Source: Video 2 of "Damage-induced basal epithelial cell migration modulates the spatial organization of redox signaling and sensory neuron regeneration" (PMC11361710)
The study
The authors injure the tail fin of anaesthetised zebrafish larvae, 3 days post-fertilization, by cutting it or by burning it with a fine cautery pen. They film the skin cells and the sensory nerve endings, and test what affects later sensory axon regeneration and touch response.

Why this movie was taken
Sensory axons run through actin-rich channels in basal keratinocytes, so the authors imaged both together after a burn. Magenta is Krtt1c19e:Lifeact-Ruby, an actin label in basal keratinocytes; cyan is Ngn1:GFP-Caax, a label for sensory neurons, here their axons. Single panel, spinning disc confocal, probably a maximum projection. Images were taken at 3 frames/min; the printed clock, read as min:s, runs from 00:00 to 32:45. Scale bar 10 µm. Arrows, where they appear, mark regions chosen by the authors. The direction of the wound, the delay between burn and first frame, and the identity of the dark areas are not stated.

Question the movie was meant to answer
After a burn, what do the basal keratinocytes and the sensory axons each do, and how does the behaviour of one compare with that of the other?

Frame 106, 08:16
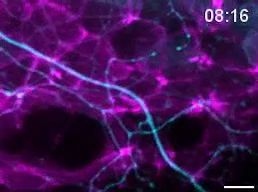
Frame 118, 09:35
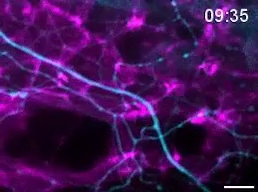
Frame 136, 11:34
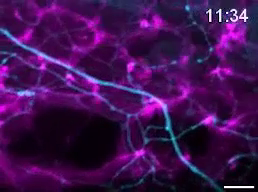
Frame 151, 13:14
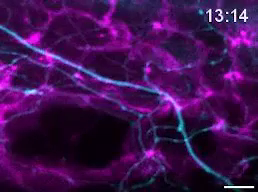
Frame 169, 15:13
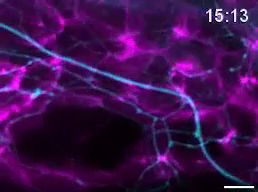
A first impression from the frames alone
The anchored side branch may cause the thick axon's hook and help stall the skin at the bend. Seen: a bead marks the side-branch origin on the thick axon by about 11:14-13:14. As the parent moves on, this bead becomes a corner (by 18:11), then a sharp V (20:10-21:50), then the hook (about 22:29-24:09). The V's apex points back toward the nearly fixed end of the branch. The tissue around the bend slows over the same period, while deeper skin keeps arriving. Inference: the branch may be a taut tether that holds the parent at one point, so the axon folds there and may locally resist skin advance. The notes treat the tether and the stall as separate. Alternatives: the hook is simple buckling in compressed skin and the branch point happens to lie at its apex, or a stiffer fin region stops both. A single thin branch may be too weak to stall skin, although it could still fold the axon.

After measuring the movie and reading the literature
Nerve fibre folds as burned skin piles up
In one filmed burn, a thick nerve fibre crumpled into a zigzag as the skin carrying it narrowed and slowed; one corner sat where a thin trailing strand joins it, but whether that strand caused the fold was not tested.

No test here can settle cause: the strand was not cut, there is no depth or tension, and this is one axon in one projected movie. What follows separates what is seen from what is inferred.

After the burn, the epidermis streams to the right carrying its axons. The reader's description holds. A bead on the thick axon carries a thin strand; the axon becomes a corner there and then a V, its opening falling from 173° to 82° between frames 109 and 289, with the apex within about 15° of the strand. Two corrections: the nub is visible by frames 46-61 and the strand by frame 70, and the strand's far end drifts before settling from about frame 151. Median images suggest this end is the turn of a hairpin, but the returning limb is faint.

Does the strand brake the skin? Slowing spans the whole field, moving upstream and upward until 29 minutes, and burned skin in Video 1 also piles up and furrows across much of the fin. One thin strand is a poor cause for that. Onset times near the bead are too close to those at the edge to locate the start.

Does it fold the axon? Skin moving right leaves the strand trailing left, so V and strand would both point upstream whichever mechanism acts. In both earlier windows (2 of 2) the strand was straight and lengthening, yet the bead kept pace with nearby actin-labelled skin (29.8 against 30.0 px; 26.2 against 25.0). Straight therefore need not mean restraining. From frame 226 to 280, masked skin flow shrinks the vertical dimension at the bend to 0.72, and the axon's node-to-bead distance shortens by a third while its length falls only 9%: it bows. At frame 316, one of three corners sharper than 100° is at the strand.

Several measurements favour the tether. Smooth flow alone predicts 135-140° at frame 280, not 97°, and the bead ends 4-5 px behind it. The bead corner sharpened before the opposite one (frames 244-259), and that opposite corner may be a consequence of the V. Only one independent fold remains elsewhere, and it came later.

I conclude that compaction-driven crumpling is the likelier cause (about 60%), that late pinning at the bead remains possible (about 35%), and that the strand very probably does not cause the stall. The paper reports that axons move with keratinocytes; its stills stop at 16:32, before the hook. Buckling of shortened axons and lengthening from held ends are known; I found no report of this fold.

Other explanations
1. The strand pins the bead late and sharpens the fold (about 35%). For: apex at the bead, aligned with the branch; strand straight; its length plateaus as the hook closes; the bead corner leads; the bead falls behind the bulge by 1.7 to 9.6 px (226-271) and behind the lower crossing by about 5 px (low-bead 7.7 to 12.6). Against: apex and strand both point upstream because of flow, so alignment is weak; no lag in 2 of 2 earlier windows; lag behind local Lifeact only 2.1 of 24 px.
2. The strand stalls the skin (about 5%). Against: slowing is field-wide and Video 1 shows a furrow across much of the fin height. Caveat: stall onset near the bead (22.0 min) and at the lower right edge (20.7-21.7) differ by less than the 2.3 min smoothing, and the lowest rows are dim, so timing alone does not exclude a start near the bead.
3. A branch point is simply a stiff or bulky place where a compressed axon folds (about 40%, overlaps the best explanation). A weaker kink near (161,75), 138° at frame 289, lies at another branch whose far end moves.
4. A stiffer distal region or wound margin stops tissue and axon together: plausible for the stall, outside the field, untested.
5. An out-of-plane fold seen in projection: cannot be excluded without the stack.
6. Splice or drift: rejected; freeze-frames excluded, and the strand's end stays within about 3 px while skin moves tens of px.

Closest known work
Nearest: PMC11361710 (source, opened in passages): same movie, axons move with burned skin. Left as new: the fold, its timing with skin narrowing, and the trailing strand.
PMC11341088 (eLife Insight, opened in passages): repeats that migrating basal cells displace axons; no folds in the passages read.
PMC5561127 (zebrafish olfactory placode, opened in passages): axons lengthen as cell bodies move passively away from attached tips. Same: drawn out from a held end by outside movement. Differs: development, no fold in a parent axon.
PMC5660205 (Drosophila motor axons, opened in passages): axons buckle when a stretch is released, then straighten. Same: buckling on imposed shortening. Differs: imposed stretch, no skin, no branch.
PMC3101194, PMC3780720, PMC2805760 (abstract openings only): fish skin axon injury and regeneration; no folded intact axon described there.

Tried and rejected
Automatic strand tracing jumped onto other axons in several frames from 181; redone with way-points. Strand brightness as a stretch gauge was dominated by crossing axons and compressed display values; not used. Arc and flow tracers first stopped on a frame-index error and were rerun. Ring flow in a check was not axon-masked, so it may be biased toward the bead's own motion; the masked version gives a larger late lag. Video 3 shows axons bending near the compacting wound, but noise and the calcium label do not permit a branch or fold test.

